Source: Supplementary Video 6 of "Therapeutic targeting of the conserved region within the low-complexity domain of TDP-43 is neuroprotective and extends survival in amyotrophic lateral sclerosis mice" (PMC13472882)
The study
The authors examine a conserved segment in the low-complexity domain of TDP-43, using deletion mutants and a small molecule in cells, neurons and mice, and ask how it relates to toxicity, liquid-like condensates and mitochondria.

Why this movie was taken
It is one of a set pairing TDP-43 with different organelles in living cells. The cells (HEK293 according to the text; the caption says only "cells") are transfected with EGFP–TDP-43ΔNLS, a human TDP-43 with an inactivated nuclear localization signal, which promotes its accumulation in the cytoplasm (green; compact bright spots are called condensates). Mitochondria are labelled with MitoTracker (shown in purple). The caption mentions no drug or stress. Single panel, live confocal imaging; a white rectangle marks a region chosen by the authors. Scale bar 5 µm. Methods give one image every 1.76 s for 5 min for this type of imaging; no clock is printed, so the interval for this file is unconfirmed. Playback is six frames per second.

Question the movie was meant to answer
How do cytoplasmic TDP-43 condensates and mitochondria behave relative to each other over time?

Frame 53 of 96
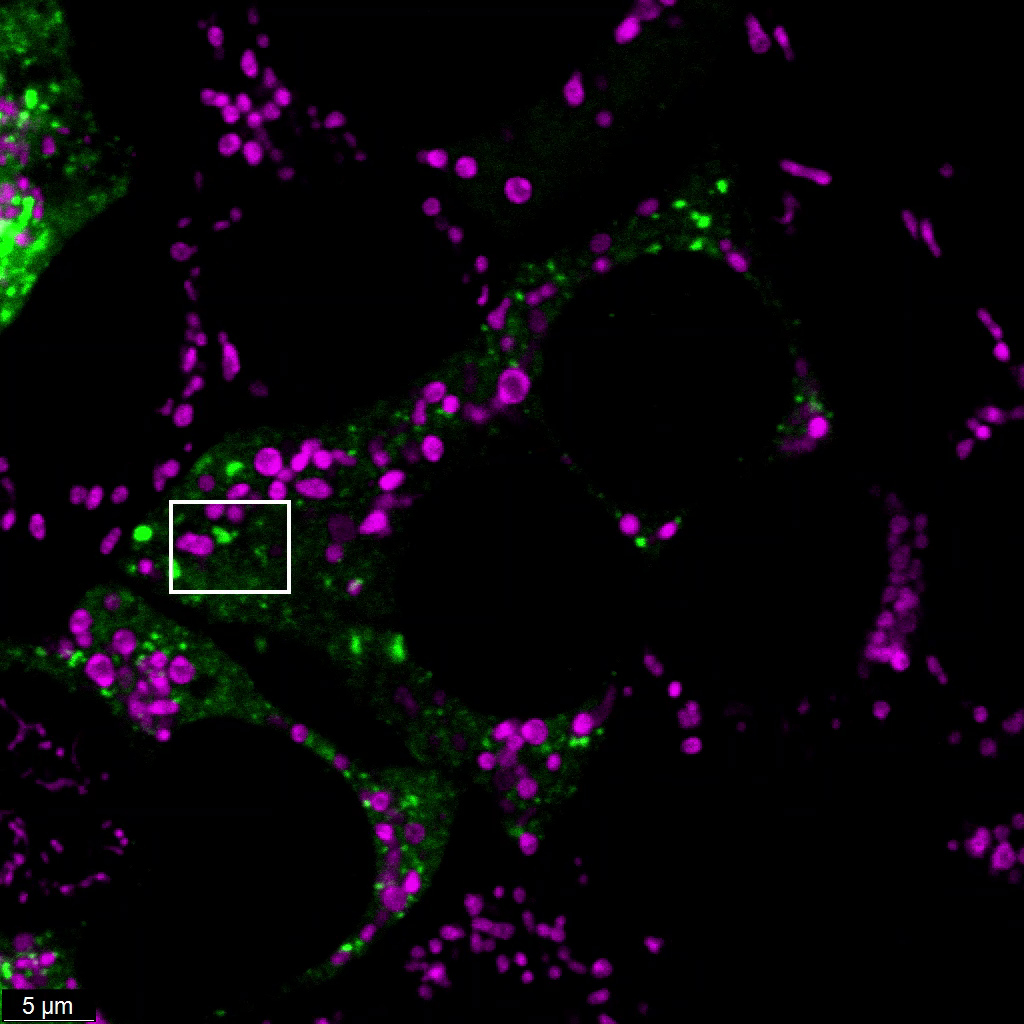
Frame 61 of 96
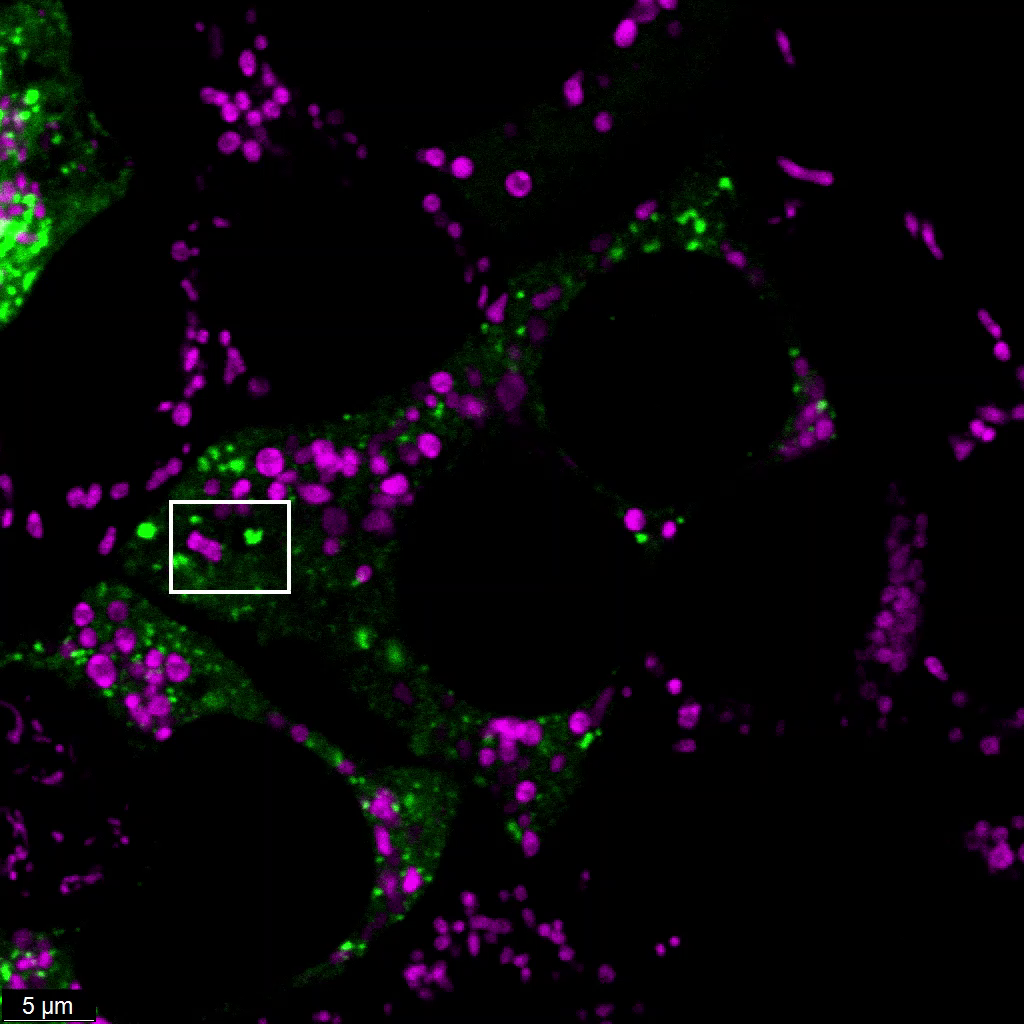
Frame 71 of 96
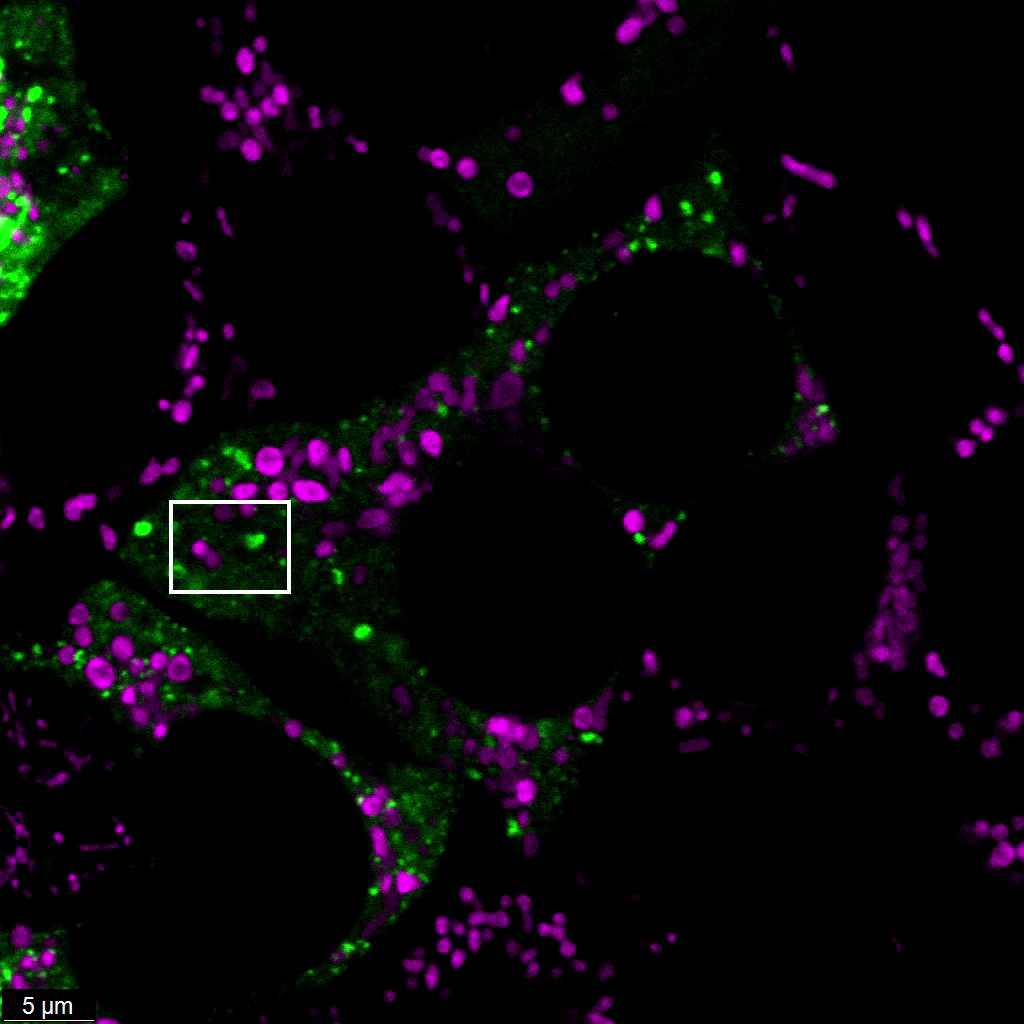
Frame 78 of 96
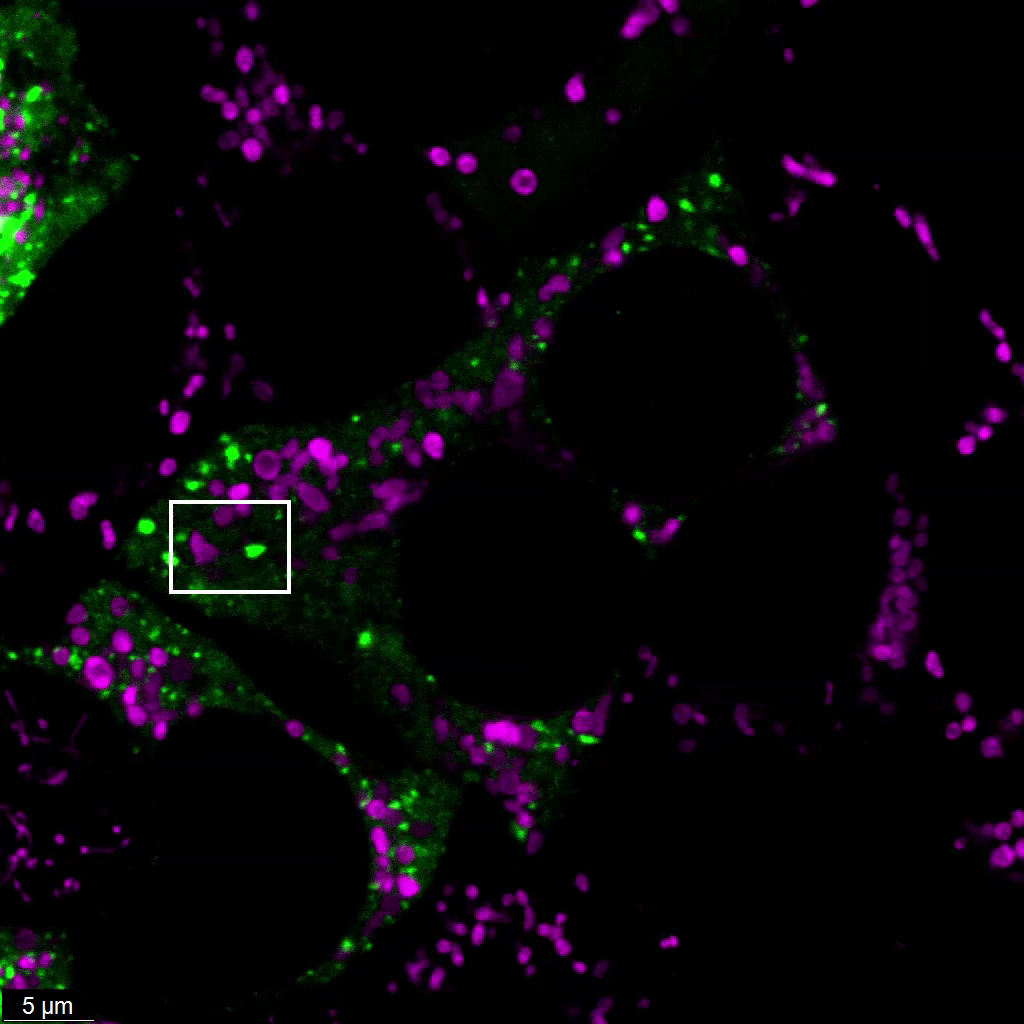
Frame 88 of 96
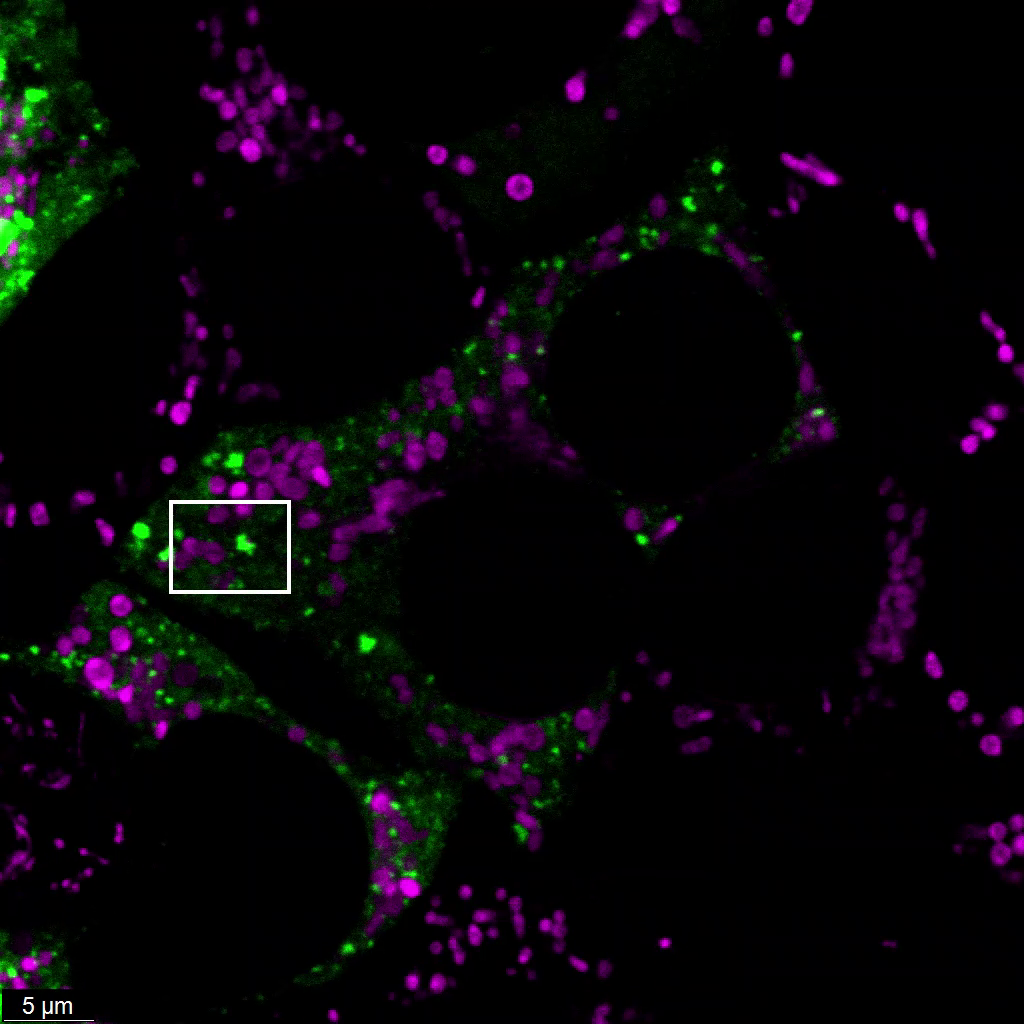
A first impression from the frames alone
MitoTracker loss appears to spread through one cell in spatial order, with a few holdouts. Seen: the large swollen mitochondrion in the arm is bright at frame 55 and dim at 58. Many arm neighbours are dim by 71-74. The boxed and top mitochondria dim around 77-82, and the lower cluster and most of the tip-side group are dim by 85-96. A few small mitochondria in the tip group stay bright beside dim ones to the end. Many mitochondria just outside this cell stay bright, and the large one in the neighbouring expressing cell does too. Established: most MitoTracker dyes load according to membrane potential, and ROS or calcium released by one mitochondrion can trigger its neighbours in other cells. Inference: depolarization may propagate through this cell rather than strike organelles independently. The notes list single steps but do not treat their order as a pattern. Slow focal tilt across the cell is the main alternative.

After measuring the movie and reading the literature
Mitochondria lose dye one by one, scattered
In this one film, many single mitochondria (27 of 50 tracked in the boxed cell, 35 of 107 in areas without the green protein) abruptly lose most of their red dye within seconds, in no detectable spatial order, which fits known light damage from this dye although light was not tested as the cause.

First, what is untested. One field, no light-dose control, no membrane-potential probe with an independent marker, no z-stack. Cause and mechanism are inferences.

Single mitochondria do lose dye abruptly during filming. The swollen one in the arm of the boxed cell keeps its outline while its brightness collapses at frames 54-57, and thumbnail strips show the same elsewhere. With one rule for all cells, 27 of 50 bright tracks step down in the boxed cell, 11 of 27 in the expressing neighbour, 0 of 8 in the brightest green cell and 35 of 107 in green-poor areas. Mirrored upward steps, a measure of tracking error, are 3 of 33, 5 of 20, 1 of 7 and 10 of 83. The file holds 58 unique frames at 1.76 s, by match to Fig. 6e, so a loss takes about 3.5-5 s. Drift and bleaching do not explain steps.

The proposed spread is not supported. Losses in the boxed cell begin well before frame 53, in the tip, arm, perinuclear area and lower cluster. Time of loss is unrelated to distance from the first-named event (26 curated events, rho 0.09; 27 uncurated, rho 0.14), and neighbours do not fail together beyond chance. Against this, events after frame 50 give rho 0.44, p 0.054, and a wave explaining half of the timing would be missed about half the time. The arm's bright area does halve first, at frame 55, which is what the first reader saw.

The boxed cell does lose more than green-poor areas late on (17/39 against 20/88, p 0.02), but not more than the neighbour (8/19), and the brightest green cell loses none of 7. A green-poor column loses 10 of 13. A TDP-43 effect is therefore not shown.

The ordinary reading is photodamage. The authors used MitoTracker Red CMXRos, which under light is reported to give reticular background, swelling and fluorescence loss (PMC8161535), and can signal between mitochondria (PMC6009383). Here a faint reticulum appears as mitochondria fail. Against universality, a vehicle mitochondrion in Extended Data Fig. 8c is still bright at 290 s.

The passages read do not discuss the loss, nor do Extended Data Figs. 7-10 plot it. Fig. 6e stops before the boxed mitochondrion dims. Supplementary Fig. 5e prints one such step uncommented, in a FUSΔNLS cell. What remains is a caution: contacts scored late in such films may involve damaged mitochondria.

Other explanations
1. Travelling wave (ROS or calcium, neighbour to neighbour), about 10%. For: arm bright area halves first; distance rho 0.44, p 0.054 after frame 50. Against: 6 early events in all regions among 26 curated, no near-pair excess, null Mantel and plane fits. Limited power for weak waves.
2. Cell-wide sensitisation of the boxed cell, for instance by TDP-43, about 10% as main cause. For: late losses 17/39 against 20/88 green-poor, p 0.02. Against: neighbour 8/19, not different; third, brightest green cell 0/7; a green-poor column loses 10 of 13. It is one cell, and mitochondria within a cell are not independent.
3. Focal tilt or z-drift, about 7% as main cause. For: a faint reticulum comes into view late beside the nucleus; green in the lower cluster falls to 0.68. Against: outlines persist while dimming in 2-3 frames, no lateral drift, stable sharpness; green steady in arm and perinuclear region. No z-stack.
4. Bleaching, about 3%. Against: unfailed mitochondria hold level (250 to 234, n=4; outside 202 to 200, n=23) and losses are steps. For: total magenta does fall late.

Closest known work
Nearest: PMC8161535 (opened, passages): same dye under light; reticular background, swelling, brief brightening, then loss. Differs: COS-7/HeLa, structured illumination, no per-mitochondrion timing map. Left as new here: only the timing of single losses in this one field.
PMC6009383 (opened; abstract only available): laser-irradiated CMXRos mitochondria make non-irradiated ones in the same cell lose potential. Same dye and cell-wide signalling; differs in partial irradiation and cell type.
PMC9146742 (opened, passages): stochastic permanent pore opening in single mitochondria rising with photon stress; TMRM, cardiomyocytes, model.
PMC11853634 (opened, passages): red dyes including CMXRos with laser light alter mitochondrial shape; fibroblasts.
PMC3150422 (opened, passages): model of ROS-induced ROS release, the proposed spread.
PMC2813265 and PMC7519669 (not opened, search abstracts): ROS-driven collapse or waves in heart cells.

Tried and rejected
Arm-distance, Mantel, plane-fit, near-pair and region tests, all events and late only, curated and uncurated: null or borderline. One uncorrected run counted the white box as bright pixels, giving a false perinuclear plateau of 0.52; masked and rerun. First comparison between cells used unequal curation (Fisher p 0.08); with equal criteria it became p 0.02, against my first statement that cells do not differ. Pooled outside cells give Mantel p 0.004 and plane p 0.015; a follow-up by area gives Kruskal p 0.025, consistent with areas failing at different times. The neighbouring cell's steps are only modestly above tracking error (11/27 down, 5/20 up). Limits: automatic tracks of at least 25 unique frames, display-scaled compressed video, rough masks, lower cluster assigned to the boxed cell by appearance, several uncorrected tests.

